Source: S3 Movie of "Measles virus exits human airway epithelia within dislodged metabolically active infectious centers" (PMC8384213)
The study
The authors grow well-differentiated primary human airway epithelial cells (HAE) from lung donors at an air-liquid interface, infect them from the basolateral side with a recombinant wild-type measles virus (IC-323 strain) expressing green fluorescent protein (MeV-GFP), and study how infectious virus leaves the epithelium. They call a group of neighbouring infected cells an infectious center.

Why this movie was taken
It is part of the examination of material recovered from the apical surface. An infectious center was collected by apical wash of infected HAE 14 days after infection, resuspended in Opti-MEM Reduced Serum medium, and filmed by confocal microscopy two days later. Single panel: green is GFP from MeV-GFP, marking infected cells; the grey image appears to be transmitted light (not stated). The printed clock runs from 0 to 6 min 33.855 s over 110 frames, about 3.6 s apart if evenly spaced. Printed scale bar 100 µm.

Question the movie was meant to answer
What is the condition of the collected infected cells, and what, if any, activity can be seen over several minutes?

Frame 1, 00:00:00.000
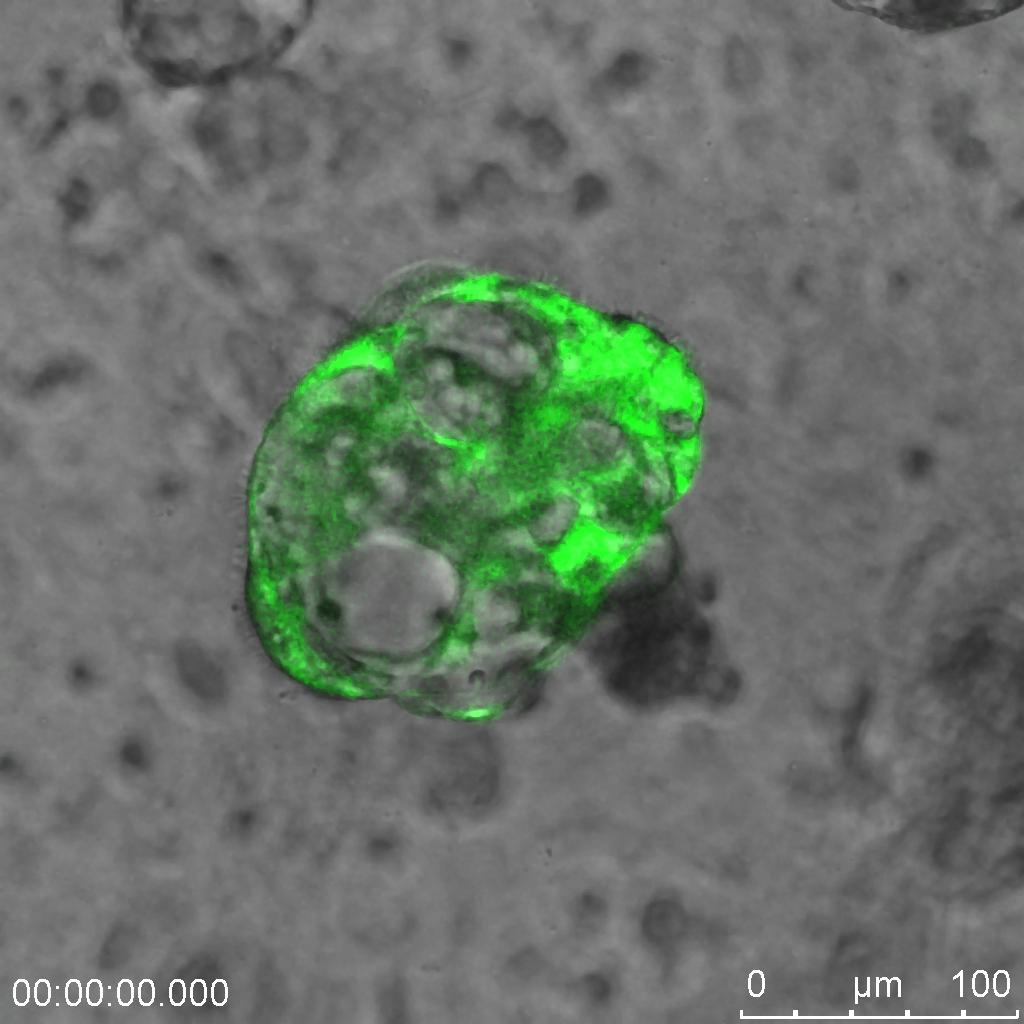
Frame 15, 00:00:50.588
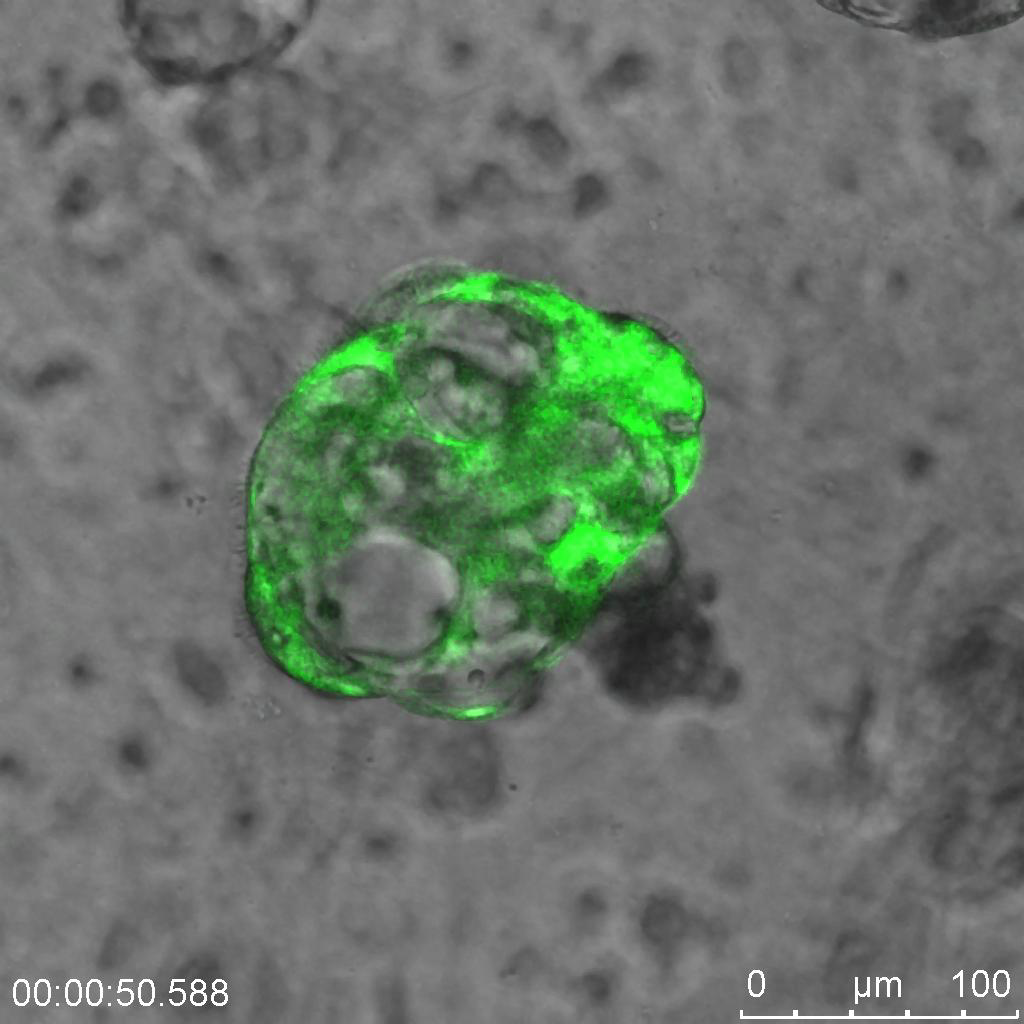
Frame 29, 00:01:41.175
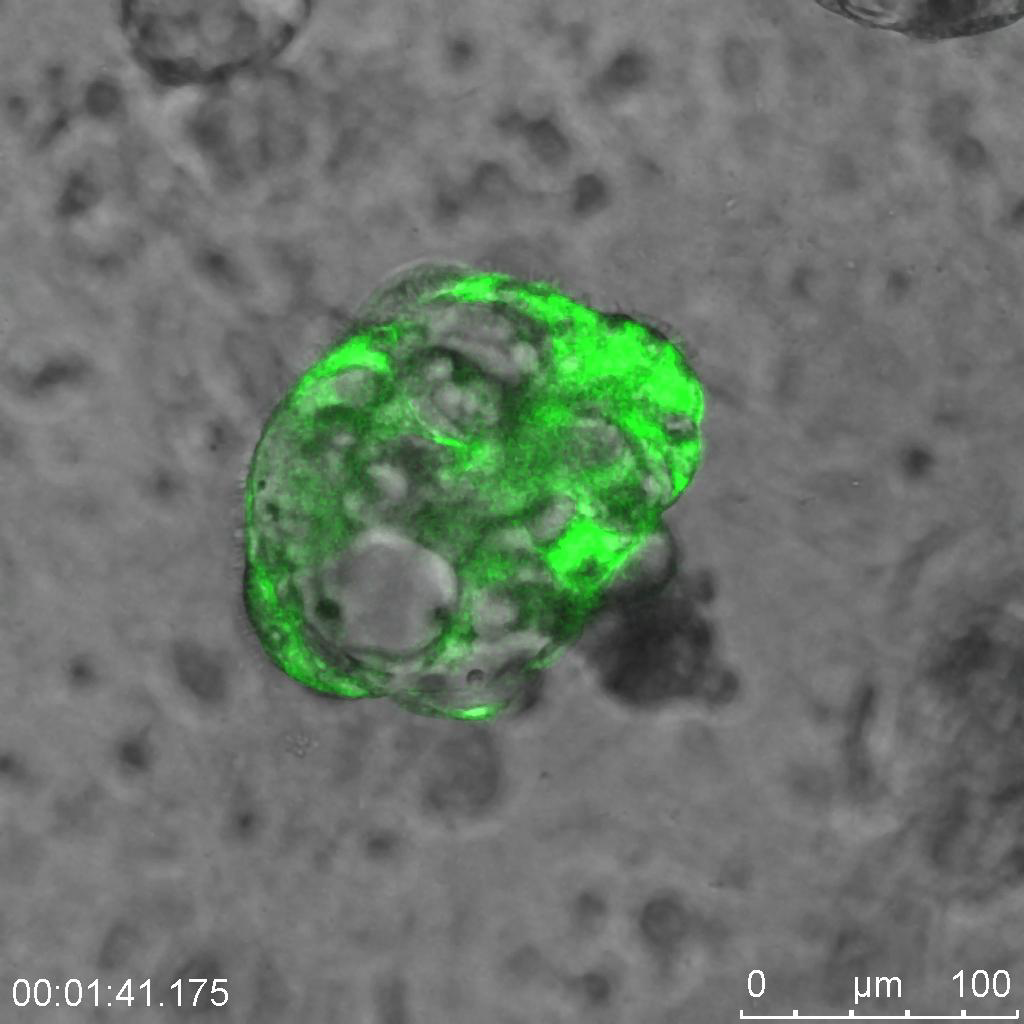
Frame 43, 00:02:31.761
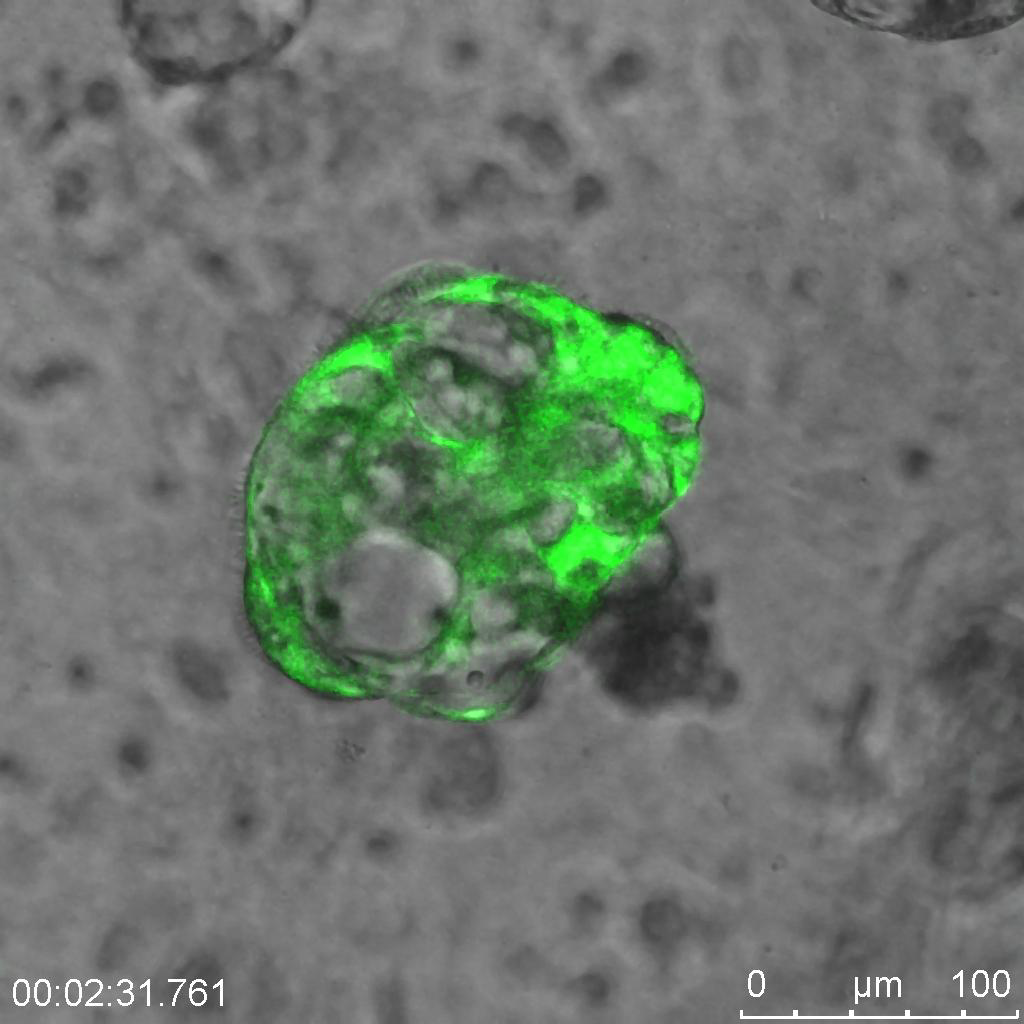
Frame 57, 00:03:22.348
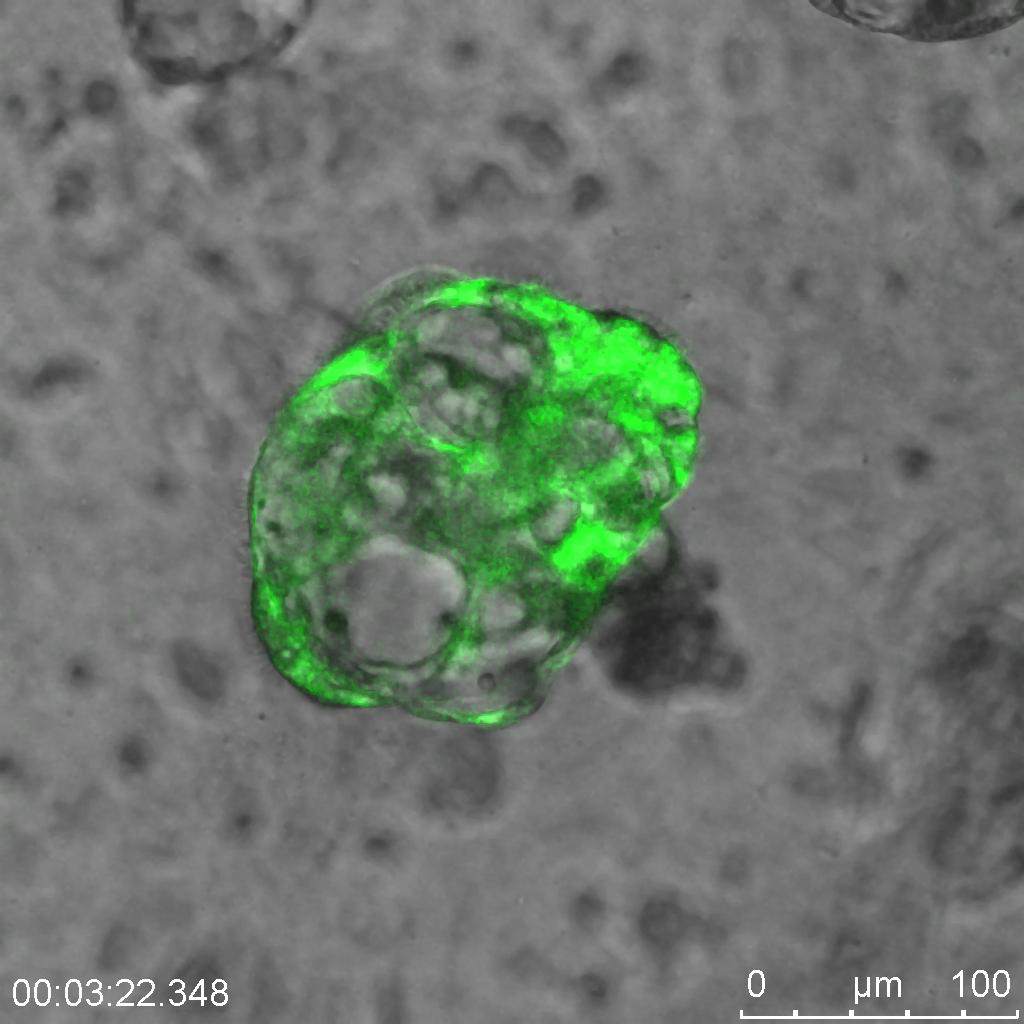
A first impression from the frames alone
Cells with strong viral gene expression appear to carry cilia that still move, two days after leaving the epithelium. Seen: a fine hair-like fringe lies directly over GFP-bright cytoplasm, changes outline from sample to sample through the last 3.6 s interval, and a particle stream starts at the same shoulder. Known: ciliary beating needs axonemal dynein and ATP. Inference: at least some infected cells probably keep axonemes, energy supply and polarity while heavily expressing viral genes, so the detached unit could be self-pumping. An overlapping uninfected ciliated cell is not excluded.

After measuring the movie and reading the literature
Cilia still beat on detached measles-infected cell clumps
One clump of measles-infected airway cells, filmed two days after collection, has three patches of moving cilia on its green surface, but the paper already reports the beating and the movie cannot show that any one tuft belongs to an infected cell.

What could not be tested comes first. No cell borders, z-sections, cilia label or immotile control exist here, so none of the moving patches (0 of 3) could be assigned to a particular cell. The available test, motion against GFP in 24 rim sectors, found no relation (Spearman 0.22, p 0.31; -0.003, p 0.99).

Cilia need an intact axoneme and ATP to beat, so moving cilia are a simple sign of life. The fringe is real. Hairs of about 4-5 µm are visible on the shoulder and more clearly on the left rim, different in each close-up frame viewed. After registration, fluctuation just outside 3 of 6 chosen arcs is 4.1-5.0 grey levels; it is 2.2-2.6 on the other three and about 2.0 in open medium. Still rims on the same body argue against jitter. Frame-to-frame correlation helps little: 0.02-0.05 early but 0.18-0.30 late on moving arcs, against 0.06-0.08 and 0.21-0.42 on still ones. Beating is therefore inferred from shape and renewal, not resolved at 3.6 s per frame.

All three moving arcs overlie GFP-containing cortex, but so does almost the whole rim. A very green right rim is still, and the dimmest sector moves in the late window. Secretory cells among GFP-positive cells (Fig 5D) could explain the first. A body without visible green carries a tuft in the same field, and GFP is reported to flow into neighbours. That an infected cell bears moving cilia is likely, not shown; strong viral expression in that cell is untested.

Particles give 551 tracklets against 1-3 in shuffled controls. Near the shoulder 20 of 20 go outward at about 0.9 µm/s, though they overlap and 16 are late. Near the left, lower-left and top-left rims only 0.44-0.55 go outward, and the far field drifts at about 0.5 µm/s. Local pumping at the shoulder is about even with deflected bulk flow.

The paper states the central result with this movie: beating persisted in some dislodged centers, evidence of active metabolism, beside caspase and ATP assays. In passages read it does not assign beating to GFP-positive cells or describe flow. Uninfected spheroids behave similarly. Other movies are z-stacks and cannot test repetition.

Conclusion: the observation is confirmed in one body; its core is the authors' own claim; the cell-level extension is unproven.

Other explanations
1. Uninfected ciliated cells carry all moving tufts: about 25%. For: a tuft on a body without visible green; no motion-GFP correlation and a moving dim sector. Against: GFP-containing cortex under 3 of 3 moving arcs, itself weak. Not testable without z-sections.
2. Rim jitter, registration error or compression noise: about 3%. Against: 3 of 3 control rims on the same body, one GFP-bright, stay at 2.2-2.6. For: edges of other bodies reach mean SD 2.8-4.6, so SD alone is not specific; the 4.6 body is itself moving and carries a tuft.
3. Passive bending of immotile cilia or mucus in flow: about 5%. Against: ambient flow about 0.5 µm/s. No immotile control exists.
4. Shoulder particle stream is bulk flow deflected by the body or driven by other bodies: about 45%. For: rightward drift across the field, no outward bias at other moving arcs, most shoulder tracklets late. Against: 20 of 20 shoulder tracklets outward and faster than ambient (0.91 against 0.49 µm/s).

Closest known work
Nearest: PMC8384213 (opened, source): same movie, same beating, same viability inference. Left as new: only the rim map (3 of 6 arcs moving, no relation to GFP) and the shoulder particle paths, both from one body.
PMC11852777 (opened by keyword): same group; detached centers remain viable; some GFP+ cells keep a ciliated transcriptome; no beating passage returned.
PMC6879720 (opened by keyword): MeV in HAE; cytosolic GFP flows into adjacent cells, a caveat for green as a per-cell infection marker.
PMC11998495 (opened by keyword): shedding of MeV-infected macaque tracheal cells; says MeV primarily infects ciliated cells; cilia movement used only as a differentiation check.
PMC5364668 (opened by keyword): uninfected nasal spheroids with outward beating cilia (9.3 Hz), some rotating; same behaviour, no virus.
PMC12646431 and PMC13729160 (opened by keyword): MeV in HAE; no passage on beating returned.

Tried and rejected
Beat frequency from the serrated left fringe: broad spectrum, line time and averaging unknown. GFP inside cilia: the profile falls smoothly on moving and still arcs alike. Motion-GFP correlation: none, early or late; not decisive because cell type varies too. Frame-to-frame correlation as a signature of fast beating: moving and still arcs differ little, and late values are not near zero. Outward flow as a general property of moving arcs: found only at the shoulder. Whole-body SD map: dominated by edges and noise in green areas. Tracking favours slow particles (3.6 s interval, 35 px limit), and the regions were chosen after seeing the tracks.

